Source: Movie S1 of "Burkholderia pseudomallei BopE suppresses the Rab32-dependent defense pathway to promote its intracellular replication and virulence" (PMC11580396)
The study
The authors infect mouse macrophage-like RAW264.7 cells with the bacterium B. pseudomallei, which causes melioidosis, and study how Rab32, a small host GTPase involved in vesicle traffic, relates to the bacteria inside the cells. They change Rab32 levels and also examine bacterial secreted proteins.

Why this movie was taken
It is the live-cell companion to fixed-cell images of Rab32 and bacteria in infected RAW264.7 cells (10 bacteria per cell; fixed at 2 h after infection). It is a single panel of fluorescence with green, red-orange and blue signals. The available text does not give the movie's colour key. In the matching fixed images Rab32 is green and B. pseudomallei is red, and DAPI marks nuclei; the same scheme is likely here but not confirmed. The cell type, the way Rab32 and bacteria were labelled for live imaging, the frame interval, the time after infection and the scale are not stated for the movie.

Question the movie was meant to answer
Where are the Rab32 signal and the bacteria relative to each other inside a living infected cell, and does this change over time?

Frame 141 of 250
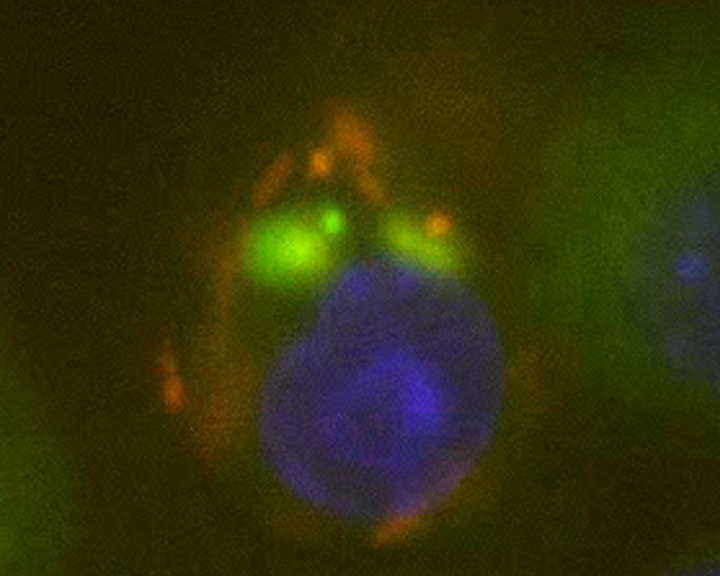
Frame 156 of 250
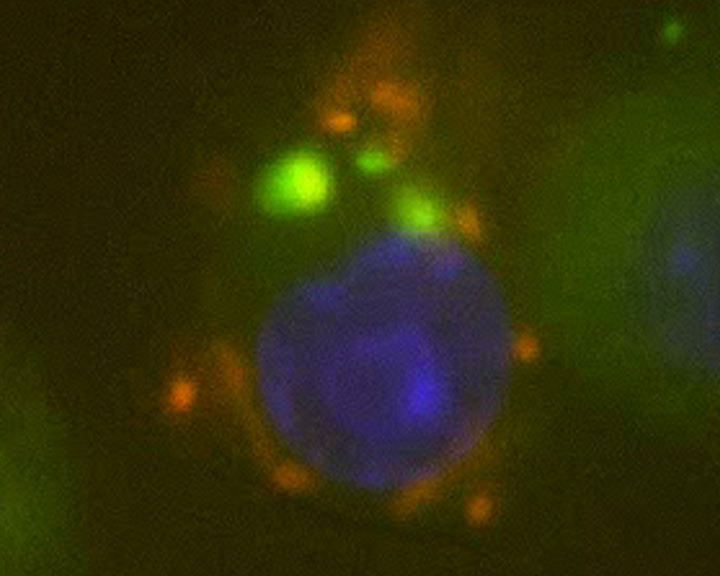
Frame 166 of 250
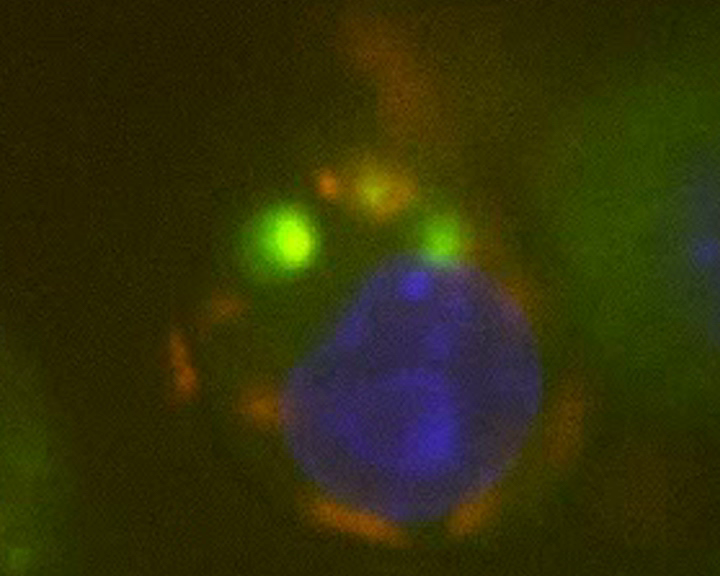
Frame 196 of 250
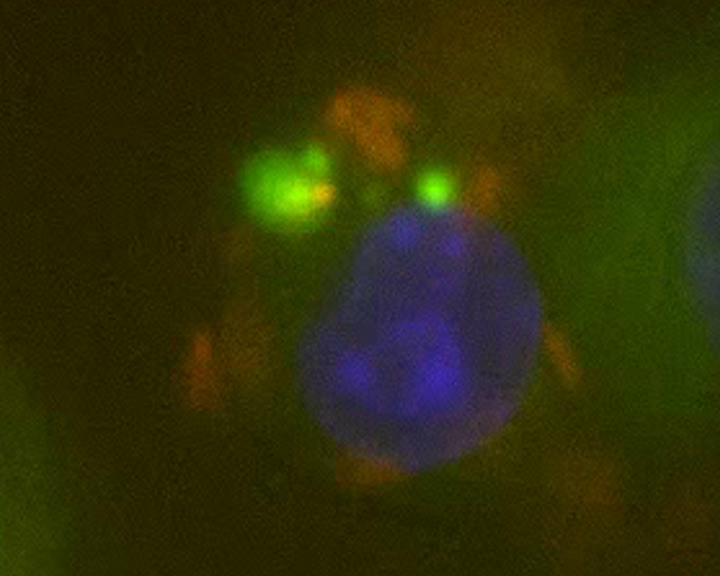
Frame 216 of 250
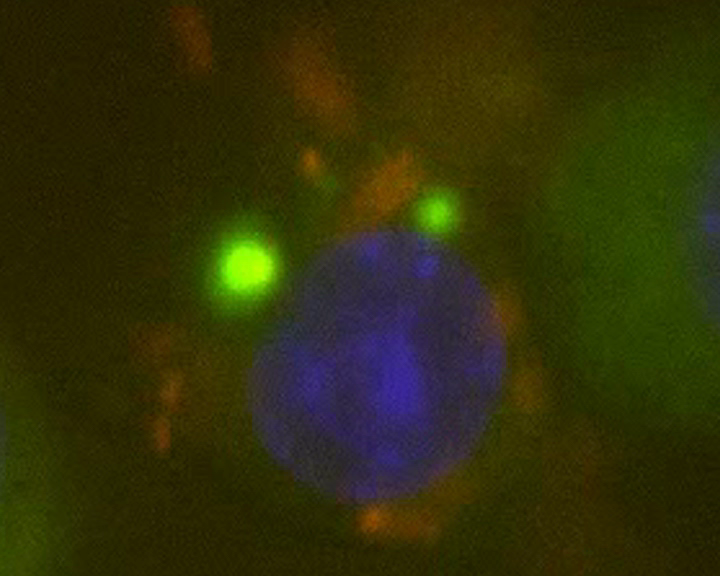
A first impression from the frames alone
A rod-shaped Rab32 sleeve becomes a compact sphere with no distinct bacterial core. Frames: at 127-134 Rab32 follows a sharp rod with bacterial signal inside. At 141-156 it blurs and shortens, by 162-166 it is compact, and at 196-225 it is a small sphere with little more bacterial signal than bare Rab32 membrane, while nearby uncoated bacteria remain visible. Inference: a membrane stretched over a rod would relax to a sphere once the rod left or lost its wall, so shape change and signal loss could be one event, either escape leaving an empty vacuole or digestion. An uncoated bacterium lies beside the body at 148-162, which permits escape but does not show it. Whether this is the same object through the blur is uncertain.

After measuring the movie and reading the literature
A Rab32-coated bacterium fades and its coat rounds up
In one infected cell in one movie, the only bacterium seen to acquire a full, lasting coat of the host protein Rab32 lost its red signal as the coat changed from a rod to a small sphere; whether it was destroyed or escaped was not tested.

The fate of this bacterium is not tested: the movie has one plane and no rupture, lysosome or viability marker. What can be shown is one event in one cell.

The supplement confirms EGFP-Rab32 and RFP-expressing B. pseudomallei. The file has 40 distinct images, so the finding spans about 20 time points at an unknown interval.

SEEN. An almost bare rod near the nucleus gains Rab32 from about frame 31 and has a resolved rod-shaped coat around a red core at 86-131. After unmixing against bare bacteria and bare Rab32 vesicles, peak bacterial signal is about 91 at frame 86, 51-69 at 121-136, 31 at 146, 11 at 166 and near zero in sharp images at 191-221. Integrated red falls from 69k at 146 to 12k at 166; aspect ratio falls from 2.1 at 141 to 1.2 at 156. Through 141-196 the body moves only 3-23 px per image relative to the nucleus, supporting one object; at 106-136 peak jumps reach 60 px, so earlier identity is less secure. This is 1 of 1 fully coated rods.

AGAINST. Two other red bodies with brief or weak green stayed red, so touching Rab32 does not predict loss. Integrated red is roughly flat until 146, then drops within about four images, which fits exit as well as digestion. Free bacteria also dim somewhat, though the brightest stay well visible. Integrated red rises again in blurred images at 206 and 236-241 beside bare bacteria.

INFERRED. Digestion with shrinkage is favoured (about 45%) because peak red fades before rounding, the sphere is smaller than simple relaxation predicts, and the other Rab32 body also loses red, with saturation limiting that comparison. Escape stays open (about 27%). The neighbour proposed as escapee was present before the loss; a yellow body at 161-171 is a better candidate but is redder than the parent had been and coincides with a passing Rab32 vesicle.

SOURCE AND LITERATURE. The paper uses the movie for recruitment and uncoated bacteria and argues for escape. Fig 1D shows coated rods and red-free round vesicles as separate snapshots; no figure I viewed follows a vesicle. The nearest paper is the same group's 2019 study of Rab32-driven lysosomal delivery, and phagosomal lysis is known for Listeria. What is left as new is a single live example linking the two shapes.

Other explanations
1) ESCAPE leaving a resealed, empty vacuole: about 27%. For: main drop within about four images; a yellow body about 39 px away at f161-171 (R/G 1.19, 0.90, 1.19), with nearby bodies red by f181, which is what a bacterium shedding its coat might look like. Against: it is redder (about 75-80 unmixed) than the parent was just before (31, 25); free bacteria were already there at f146-156; a bare Rab32 vesicle was moving into that spot (f146, f156), so overlap explains the yellow. The uncoated bacterium cited by the first reader at f148-162 was already beside the coated rod at f131-136, so it is unlikely to be the escapee. No rupture marker.

2) OBJECT SWAP or rod out of plane: about 20%. For: single plane, wide-field blur, and peak jumps of 21-60 px at f106-136; bare Rab32 vesicles pass within 110 px at f141-156. Against: steps of 3-23 px through f141-196; no red returns in sharp images.

3) ROD TURNED END-ON: about 2%. Red should be kept or rise; it goes to about zero.

4) BLEACHING, bleed-through or display scaling: about 4%. Bare bacteria stay visible and the bare-vesicle ratio is constant, though some general red decline exists.

5) Acid quenching of RFP in an intact bacterium: about 2%. Untested; does not explain rounding.

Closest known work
NEAREST: PMC6594657 (opened by passages). Same group, bacterium and cell line: Rab32 recruited to phagosomes, promotes lysosomal delivery; without it more bacteria escape (electron microscopy). Left as new: one vesicle followed live from coat gain to red loss and rounding. The mechanism is not new and is not shown here.

PMC11580396 (source, opened): same movie; recruitment and escape claimed, this transition not described.

PMC1839167 (passages): Listeria trapped in phagosomes of activated macrophages are lysed, GFP spreads to several vacuoles. Same kind of event; no Rab32, different bacterium, shown by immunofluorescence microscopy.

PMC10844605 (passages): live Shigella vacuole rupture, galectin-marked remnants pulled away. Shows what tested escape looks like.

PMC7810368 (passages): Rab32/BLOC-3 limits Salmonella; Rab32 localisation in fixed cells.

PMC7580998 (abstract only): live tracking of Listeria vacuole residence and escape.

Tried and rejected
Bleaching as full cause (bare bacteria still bright; but some general decline). Bleed-through. Unmixing sensitivity. End-on rod. Relaxation at constant membrane area or volume. The f148-162 neighbour as escapee (already there at f131-136). Red at f206, f236 and f241: positive in integrated signal, but blurred beside bare bacteria, with sharp images before (f191-196) and between (f211-221) empty; a return of red after f221 has no equally sharp image to rule it out. My earlier wording 'graded loss' is narrowed: peak red is graded, integrated red is roughly flat to f146. Added test: continuity relative to the nucleus supports identity at f141-196, less so at f106-136. Added count: two other red bodies with brief green did not fade.

